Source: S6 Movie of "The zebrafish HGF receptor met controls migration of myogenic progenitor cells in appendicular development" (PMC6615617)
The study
The authors use CRISPR/Cas9 to make zebrafish carrying a frameshift mutation in met, and examine migratory muscle progenitor cells (MMPs), which leave the anterior somites, and the muscles derived from them.

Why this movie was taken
It follows MMPs live in a met-/- mutant embryo from 48 to 72 hpf; it continues a mutant movie ending at 48 hpf, and wild-type siblings were filmed for comparison. Green is the transgene pax3a:EGFP, used as a marker of MMPs. Single panel, one channel. Embryos were sedated and mounted in low-melt agarose; a z-stack was taken every 45 min (33 frames, consistent with about 24 h). The paper follows MMP groups for the sternohyoideus, pectoral fin bud and posterior hypaxial muscle, but nothing is labelled in these frames. No clock or scale bar is visible; the view is probably lateral, as in the related figure, but this is not stated for the movie.

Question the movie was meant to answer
How do the pax3a:EGFP+ cells and cell groups in a met-/- embryo change in position, size and shape over this period?

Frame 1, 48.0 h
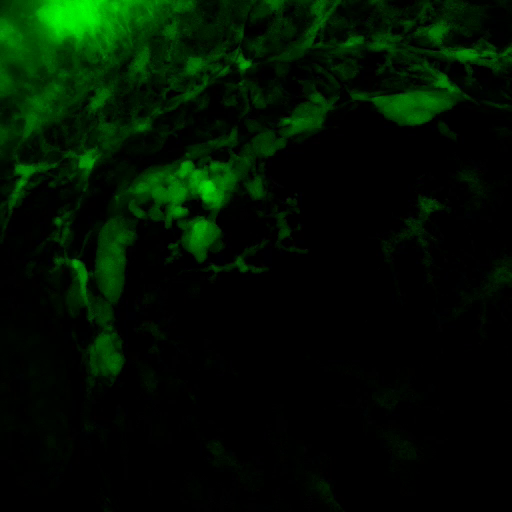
Migratory muscle progenitors (MMPs) normally leave the ventral edges of the anterior somites and travel to distant sites, where they form the sternohyoideus, pectoral fin muscles and posterior hypaxial muscle. In mouse limbs, HGF from the target tissue activates Met on these cells and promotes both their release from the somite and their migration; in zebrafish, hgfa is expressed throughout the fin bud, but no Hgf has been reported along the sternohyoideus route (PMC6004694). Met loss need not therefore affect every group equally. This embryo carries a frameshift in met, so the movie asks how its MMPs are arranged at 48 hpf and whether they advance, spread or remodel over the next day.

The pax3a:EGFP+ cells are not uniformly confined to the somites. They form discrete groups along an arc bordering the dark area, probably the yolk: a crowded cluster of rounded cells with a compact lobe below it, a smooth elongated mass and a smaller cluster farther along the arc, and a separate spindle-shaped mass at the other end. By comparison with the wild-type movie at 48 hpf, the crowded cluster is probably the pectoral fin group, the elongated chain the sternohyoideus stream and the spindle posterior hypaxial muscle. The wild-type fin group covers more than twice the area, its sternohyoideus strand already runs out of the field, and its hypaxial mass is already a long, streaked wedge; all three therefore look small or late here, with one embryo of each genotype and assuming equal magnification. The marker is not exclusive to muscle: pax3a is also active in dorsal neural tube and neural crest, so the intense dorsal signal is probably neural and the branched, isolated cells are probably pigment-lineage cells.

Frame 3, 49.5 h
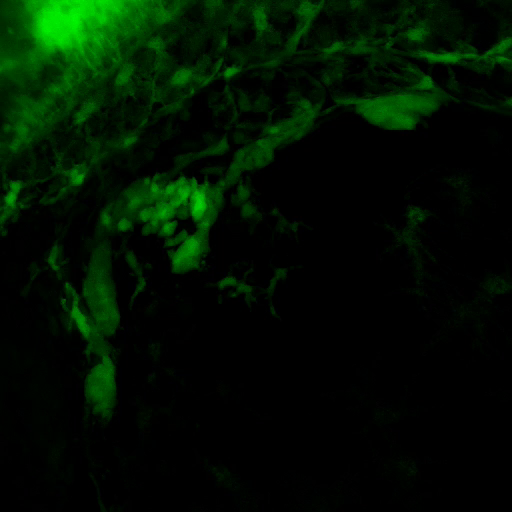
The probable sternohyoideus stream keeps advancing without functional Met. The whole embryo shifts and tilts slightly in the mount, carrying the dorsal tissue along, but the elongated mass and the small group at its tip move ventrally, the tip between two and three times as far as the neighbouring crowded cluster. The tip group also changes from a lumpy knot to a smoother, longer form, as expected if its cells are aligning. Cell migration, or tension and growth in the surrounding tissue, could draw the chain out; Met-independent cues or residual maternal Met are possible, and the pace may still be below wild type.

Closer to the somites, the rounded groups between the cluster and the spindle-shaped mass become a more continuous, streaked strand, probably cells elongating. The lobe below the cluster narrows and becomes angular, joined by a stalk, while the spindle itself shows little clear change. The branched cells reshape and relocate faster than the compact groups, which fits the pigment-lineage reading.

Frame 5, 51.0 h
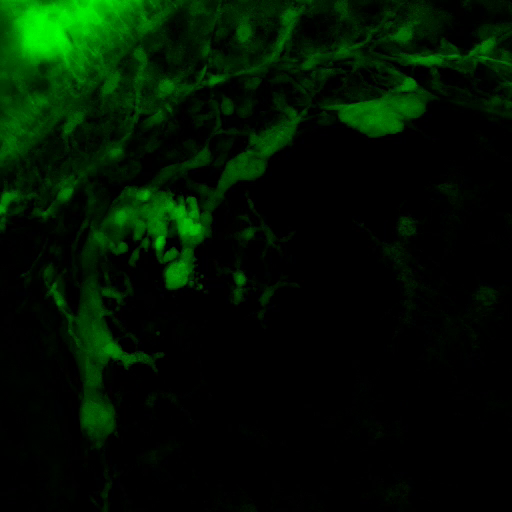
The probable sternohyoideus stream stays joined and continues ventrally, now more slowly: its tip group moves farther than the neighbouring lobe, although about a third of the shift is shared with the non-muscle tissue beside it. The gap behind the tip fills into a longer neck while the tip rounds up, so my earlier reading of lasting alignment is weakened; the chain may instead be moving by cycles of stretching and gathering. Likewise, the strand beside the spindle-shaped mass loses its streaks and becomes two smooth, joined swellings, suggesting cells packing together rather than steady elongation.

In the crowded cluster, cells along the ventral margin separate and lengthen, a sign of active shape change or weaker adhesion without proof of migration. The lobe rounds, and small EGFP+ particles gather beside it, possibly shed fragments or early cell death. A branched cell, probably pigment lineage, apparently crosses the stream: its body lies on one flank, then processes and a body emerge on the other, though two cells are possible.

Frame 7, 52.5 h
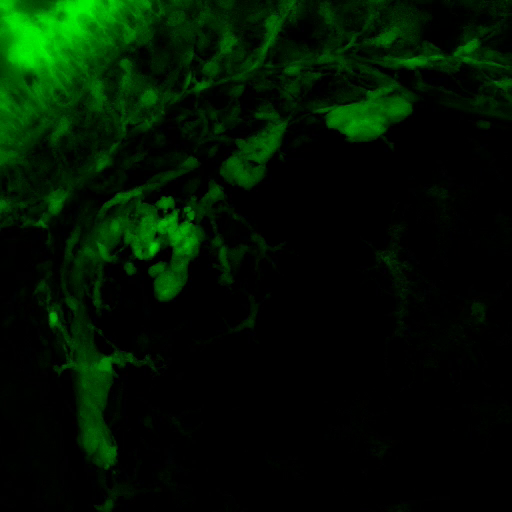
The probable sternohyoideus stream is shifting its mass toward its ventral end. Its tip advances farther ventrally than the lobe of the crowded cluster, so drift alone does not explain it, while the neck fills out until neck and tip form one broad, faintly streaked band. The part behind becomes thin and faint. Trailing cells probably catch up and pack alongside the leaders, though local cell growth could add bulk, so some advance continues without functional Met.

The two joined swellings separate from the crowded cluster. By 51.8 h they have parted from their own tail, which still touches the cluster; by 52.5 h that leftover piece has come away too, as a small compact body crossed by branched processes. It is probably a few cells of the strand overlapped by a pigment-lineage cell. In the cluster, finger-like cells give way to rounder ones, a few standing apart, without net dispersal. Particles beside the lobe disappear as others appear at the cluster's edge, consistent with small-scale cell breakdown and clearance, though unproven. The branched cell now appears to straddle the stream, with processes on both flanks.

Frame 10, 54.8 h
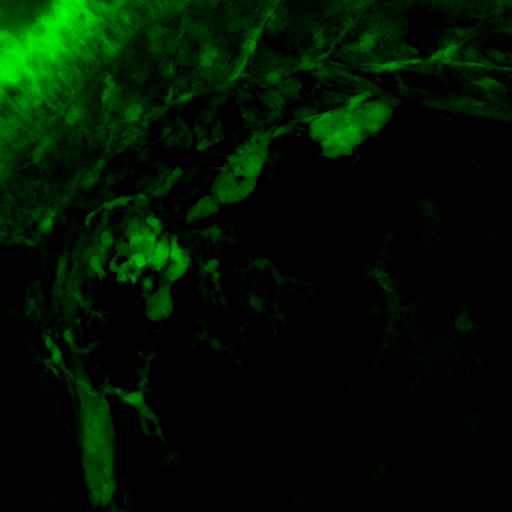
The probable sternohyoideus stream keeps lengthening ventrally without functional Met. Its tip travels nearly twice as far as the lobe of the crowded cluster, while the irregular, knobbed band becomes a longer, straight-sided one with faint lengthwise streaks. Cells are probably aligning and packing along the migration axis, perhaps an early step toward a muscle strap, though stretching by growing tissue would look similar.

The branched cell pulls clear of the stream, its body now beside it, which supports one pigment-lineage cell crossing over.

Nearer the somites, the compact piece left by the two swellings rounds, then elongates and abuts the swellings again, so contacts along the chain are dynamic. The spindle-shaped mass deepens ventrally into lobes with short projections, suggesting local protrusive activity. Particles around the crowded cluster briefly increase, then vanish as its cells become elongated and curved, again without dispersal.

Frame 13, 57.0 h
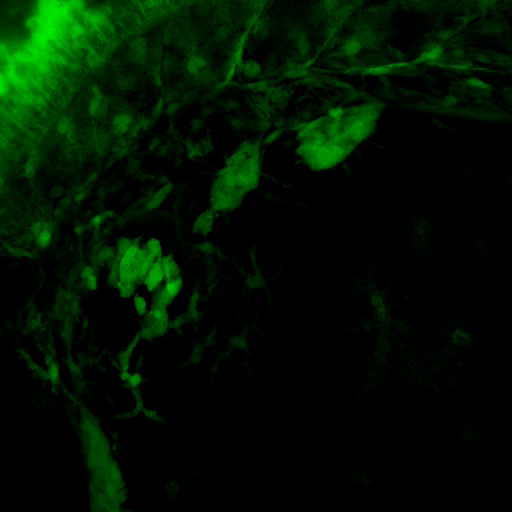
The probable hypaxial groups are consolidating more than they are dispersing. The two joined swellings merge into one faintly streaked teardrop as the gap between them fills, and the spindle-shaped mass loses its lobes and becomes a smoother wedge with fine filopodia-like projections on its ventral edge. That edge moves two to three times as far ventrally as the mass's dorsal corner, so the mass is deepening from a nearly fixed upper end without leaving it. In wild type at 57 h, the corresponding wedge already reaches much farther ventrally. The small group ahead of the teardrop frays, thins beside a transient bright particle, then contracts into a smaller knot; cell loss or a shape change could explain this.

In the crowded cluster, curved cells become plumper and packed, while one oval cell stays apart beside the lobe's stalk.

The probable sternohyoideus stream shifts farther ventrally and its tip leaves the field, so its lengthening can no longer be measured. The neighbouring branched cell moves against the drift and extends a process to the lobe, as a motile pigment-lineage cell could.

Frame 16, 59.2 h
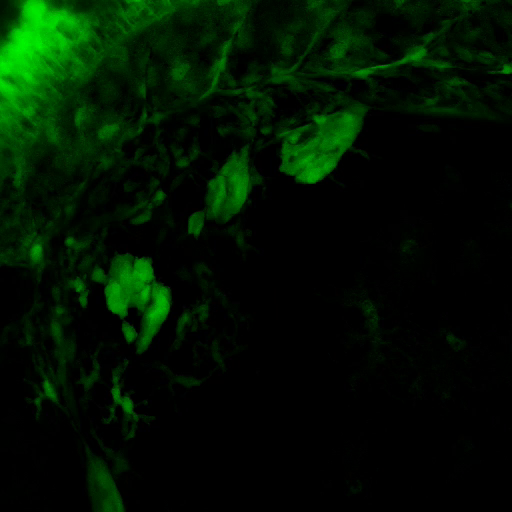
The EGFP+ groups are reorganising internally while the probable hypaxial mass keeps deepening. In the crowded cluster, the lobe, its stalk and the cells above them join into one smooth finger, while the remaining cells pack more tightly. The finger then tapers, but its end moves only a little farther than the neighbouring non-muscle tissue, so remodelled adhesion and cell elongation probably explain it better than advance. The oval cell briefly bridges cluster and lobe before rounding off again, and the branched cell loses its contact with the lobe.

The spindle-shaped mass gains clearer parallel streaks, consistent with progenitors aligning, perhaps toward muscle differentiation, and its ventral edge moves about three times as far as its dorsal corner, so it extends ventrally as it aligns. A lengthwise cleft now divides the teardrop, so the merger I described was probably close packing; the small knot persists, which weakens the case for its loss.

The visible rear of the probable sternohyoideus stream tapers and shifts ventrally more than twice as far as the cluster. Trailing cells therefore probably still follow without functional Met, although traction from surrounding tissue remains possible.

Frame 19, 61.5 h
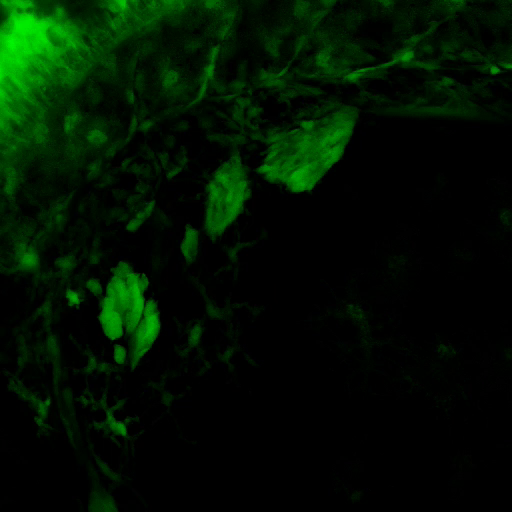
The probable hypaxial groups are becoming more ordered and elongated, so Met loss has not stopped these progenitors from remodelling. In the spindle-shaped mass, finer, more numerous parallel streaks replace coarse lobes, and its edge facing the teardrop extends beyond the embryo's drift while its ventral edge barely does. The cells are probably elongating into early fibres, which widens the mass without true outward migration; differentiation would need a muscle marker. The teardrop lengthens ventrally, its cleft giving way to fine streaks. The small knot briefly bridges to it, then detaches as a tapered group farther ventral.

In the crowded cluster, rounded cells become long and aligned side by side, and a cleft now separates the finger, so last interval's fusion was probably temporary packing. Particles beside the finger appear and clear again, with no obvious loss of bulk.

The probable sternohyoideus stream's rear again shifts ventrally about twice as far as the cluster, leaving a thin tail, as continuing migration or tissue traction would.

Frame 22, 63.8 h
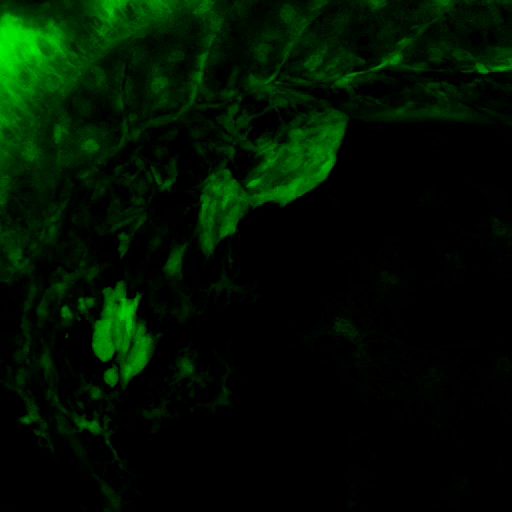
The probable hypaxial groups are linking into one continuous sheet, which suggests that Met-deficient progenitors can still elongate and make contacts. The spindle-shaped mass extends its near corner toward the teardrop, touches it by 62.2 h and then broadens the contact into a bridge. Its dorsal corner mostly follows the embryo's drift, while the ventral edge facing the teardrop goes somewhat farther. In the wild-type movie, a strand anterior to the hypaxial wedge has already joined it by about 55 h, so such a junction is probably normal and late here. The teardrop's fine texture resolves into coarser lengthwise bundles, probably aligning or fusing myocytes, and earlier contacts here have reversed. The small knot stays separate, dimmer and drawn out at the end facing the teardrop.

In the crowded cluster, cells remain long and side by side, with pointed dorsal ends. The whole cluster moves ventrally about twice as far as the non-muscle tissue just dorsal to it; since it moves as a block, outgrowth of the fin bud probably carries it. Particles appear briefly at the finger's tip. Two small bodies beside the cluster shrink or fragment, probably dying cells, though pigment-lineage cells changing shape could look similar.

The probable sternohyoideus rear has almost left the field, so its behaviour can no longer be judged.

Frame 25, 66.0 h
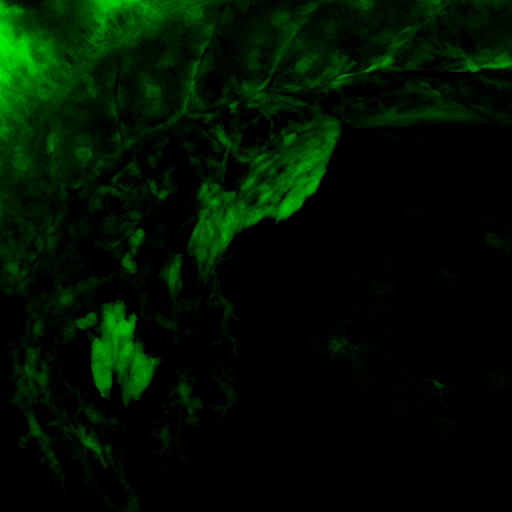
The probable hypaxial groups stay joined: the bridge between spindle-shaped mass and teardrop broadens, so this contact has lasted where earlier ones reversed, although the streaks on its two sides still run about 25 degrees apart. They are therefore probably two adjoining fibre groups more than one uniform sheet. The teardrop's tip and the mass's ventral corner both move farther ventrally than the embryo's drift, while the dorsal corner barely shifts. Cells are therefore probably elongating or extending from a fixed dorsal end, so ventral extension can occur without functional Met, though tissue growth could contribute. A branched cell, probably pigment lineage, stretches alongside the teardrop's tip and blurs its exact end. The small knot sends a thin process ventrally, and a brief knob toward the teardrop disappears.

In the crowded cluster, the oval cell first touches the neighbouring elongated cell through a narrow neck, then becomes continuous with it as that cell lengthens. Myoblast fusion could produce this, but overlap or close adhesion cannot be excluded. The two small bodies beside the cluster persist as a joined pair, which weakens my dying-cell reading.

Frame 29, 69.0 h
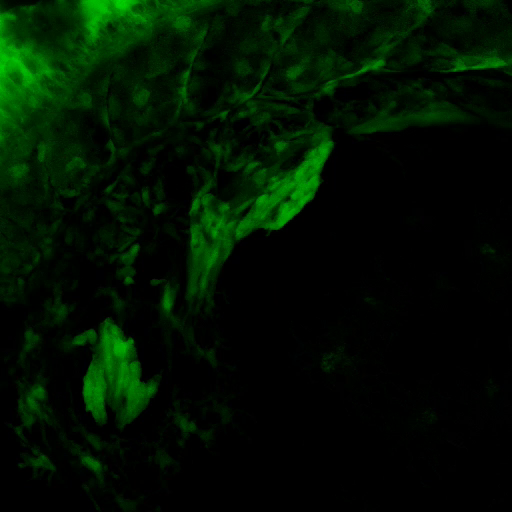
The joined hypaxial groups are sorting into muscle-like bundles, so these Met-deficient progenitors keep organising. The teardrop lengthens steadily, its ventral end moving about three times as far as the dorsal corner of the spindle-shaped mass, and its wedge becomes a straighter strap ending in several fine strands. Cells are probably elongating in parallel, though nearby tissue also stretches ventrally. The spindle-shaped mass thins on its inner dorsal side while thick, separate bundles remain along its yolk-facing edge, as if cells were compacting or fusing into fibres. The two parts stay joined, but their fibre directions diverge further, to about 35 degrees, as the strap straightens.

The small knot rounds into a bright ball at 67.5 h, then elongates again. Mitotic rounding is possible, but no clear daughter pair appears.

In the crowded cluster, the dorsal points converge into one peak and the bundle lengthens modestly. The paired bodies become one bent form touching it, further weakening my dying-cell reading.

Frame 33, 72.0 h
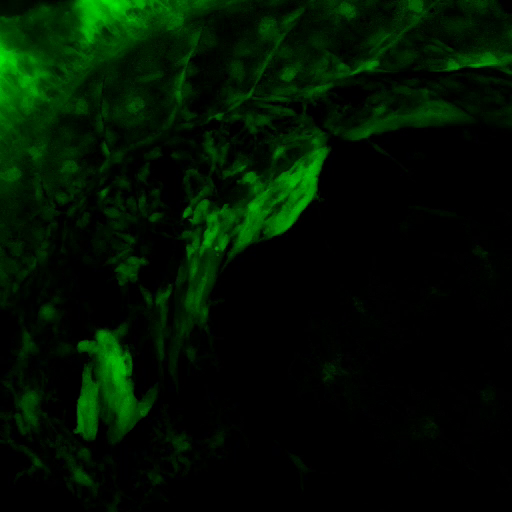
The probable hypaxial strap is separating into zones. Ventrally its cells form smooth, parallel fibres, while dorsally short, plump cells crowd a sharp boundary that appears by 70.5 h. The ventral cells are probably differentiating first, and the dorsal ones may be still-unfused progenitors; the ventral fibres' weaker EGFP could reflect declining pax3a activity or greater depth. The wild-type hypaxial muscle also contains dim fibres beside small bright cells by this age, so this zoning is probably part of normal maturation. A slender strand along the strap's anterior edge grows well beyond drift, quickly until 71.2 h and then slower, so ventral extension continues without functional Met. The spindle-shaped mass also sharpens into a point where it meets the strap.

The small knot draws out into a thin spindle parallel to the strap, which weakens mitotic rounding as its explanation. A branched cell, probably pigment lineage, touches it at 70.5 h, then retracts, leaving a forked end.

In the crowded cluster, a cleft lengthens until one flank is almost a separate bundle, and the bent body joins the dorsal peak as a hook. Cells are still regrouping while the cluster shifts ventrally, still somewhat farther than the tissue beside it. The wild-type fin group at 72 h covers at least three and a half times this area, even with part of it outside the field, so this group is probably short of cells, in a comparison of one embryo each.

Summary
Migratory muscle progenitors normally leave the anterior somites, travel to distant sites and differentiate. HGF-Met signalling promotes release and migration in mouse limbs; in zebrafish, hgfa is expressed in the fin bud, but no Hgf has been reported along the sternohyoideus route (PMC6004694). In this met-/- embryo, discrete pax3a:EGFP+ groups already lay outside the somites at 48.0 h. The earlier mutant movie shows the bright group that becomes the crowded cluster leaving the ventral somite margin as a compact mass. The probable sternohyoideus stream lengthened ventrally and shifted its bulk toward its tip until the tip left the field by 57.0 h. Its rear had almost gone by 63.8 h.

The probable hypaxial groups first repacked and deepened. From about 59 h they became clearly streaked, by 62.2 h the spindle-shaped mass and teardrop touched, and by 72.0 h they formed joined, muscle-like bundles with a ventrally extending strap. The crowded cluster, probably the pectoral fin group, went from rounded to long, parallel cells without dispersing and without gaining area. These Met-deficient cells therefore probably still align, adhere and perhaps differentiate, but the fin group does not expand. The embryo's drift and tissue growth also carry the groups, and branched EGFP+ cells, probably pigment lineage, move among them.

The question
The movie answers the question well for position and shape, and the wild-type movie adds size and timing. The probable sternohyoideus stream moves ventrally and becomes a longer band (48.0–54.8 h); in wild type its strand has already left the field at 48 h, so it is probably delayed here but not blocked. The spindle-shaped mass changes from a compact body to a streaked wedge joined to the teardrop (59.2–63.8 h), and the teardrop lengthens into a strap (66.0–72.0 h). In wild type, a long streaked wedge is present at 48 h and a strand has joined it by about 55 h, again suggesting delay. The crowded cluster elongates into a split bundle (61.5–72.0 h). It moves ventrally about twice as far as the tissue just dorsal to it, a ratio the wild-type fin group also shows, so fin-bud outgrowth probably carries it. Its area is about the same at 72 h as at 49.5 h, whereas the wild-type group starts more than twice as large and grows by at least half. Group identities are inferred by position, magnification is assumed equal, and there is one embryo of each genotype; cell numbers and causes are not measured.

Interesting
1. The fin group appears most affected: small at 48 h and not expanding, yet its cells still become parallel and elongated (48.0–72.0 h), as in the much larger wild-type group. Differentiation may therefore be separable from Met-dependent recruitment. In the companion film at 3 dpf, a met-/- larva's pectoral fin still folds and opens while its body stays in place, which would fit some working fin muscle, though passive movement is not excluded. The size difference is clear, its cause is not. Counting myosin+ and proliferating or dying fin cells in several siblings of each genotype would test this.

2. The strap acquires a boundary between plump dorsal cells and smooth, dimmer ventral fibres (70.5–72.0 h), perhaps progenitors beside differentiating muscle. Wild-type hypaxial muscle also shows dim fibres beside small bright cells, so this is probably normal maturation reached without Met. Confidence is moderate, because greater depth could also dim the fibres. Pax7, myogenin and myosin staining, with a constitutive second reporter, would separate these explanations.

3. A faint elongated EGFP+ mass lies behind the spindle-shaped mass, visible by about 54 h and clear at 72.0 h. A dim band already lies along that somite edge at the end of the earlier mutant movie, so part of the change is tissue drifting into view; it also brightens after 66 h, when drift is small. It could be hypaxial progenitors of the next somites. Confidence is low. Photoconverting single somites at 48 h and tracking their cells in mutants and siblings would test its origin.

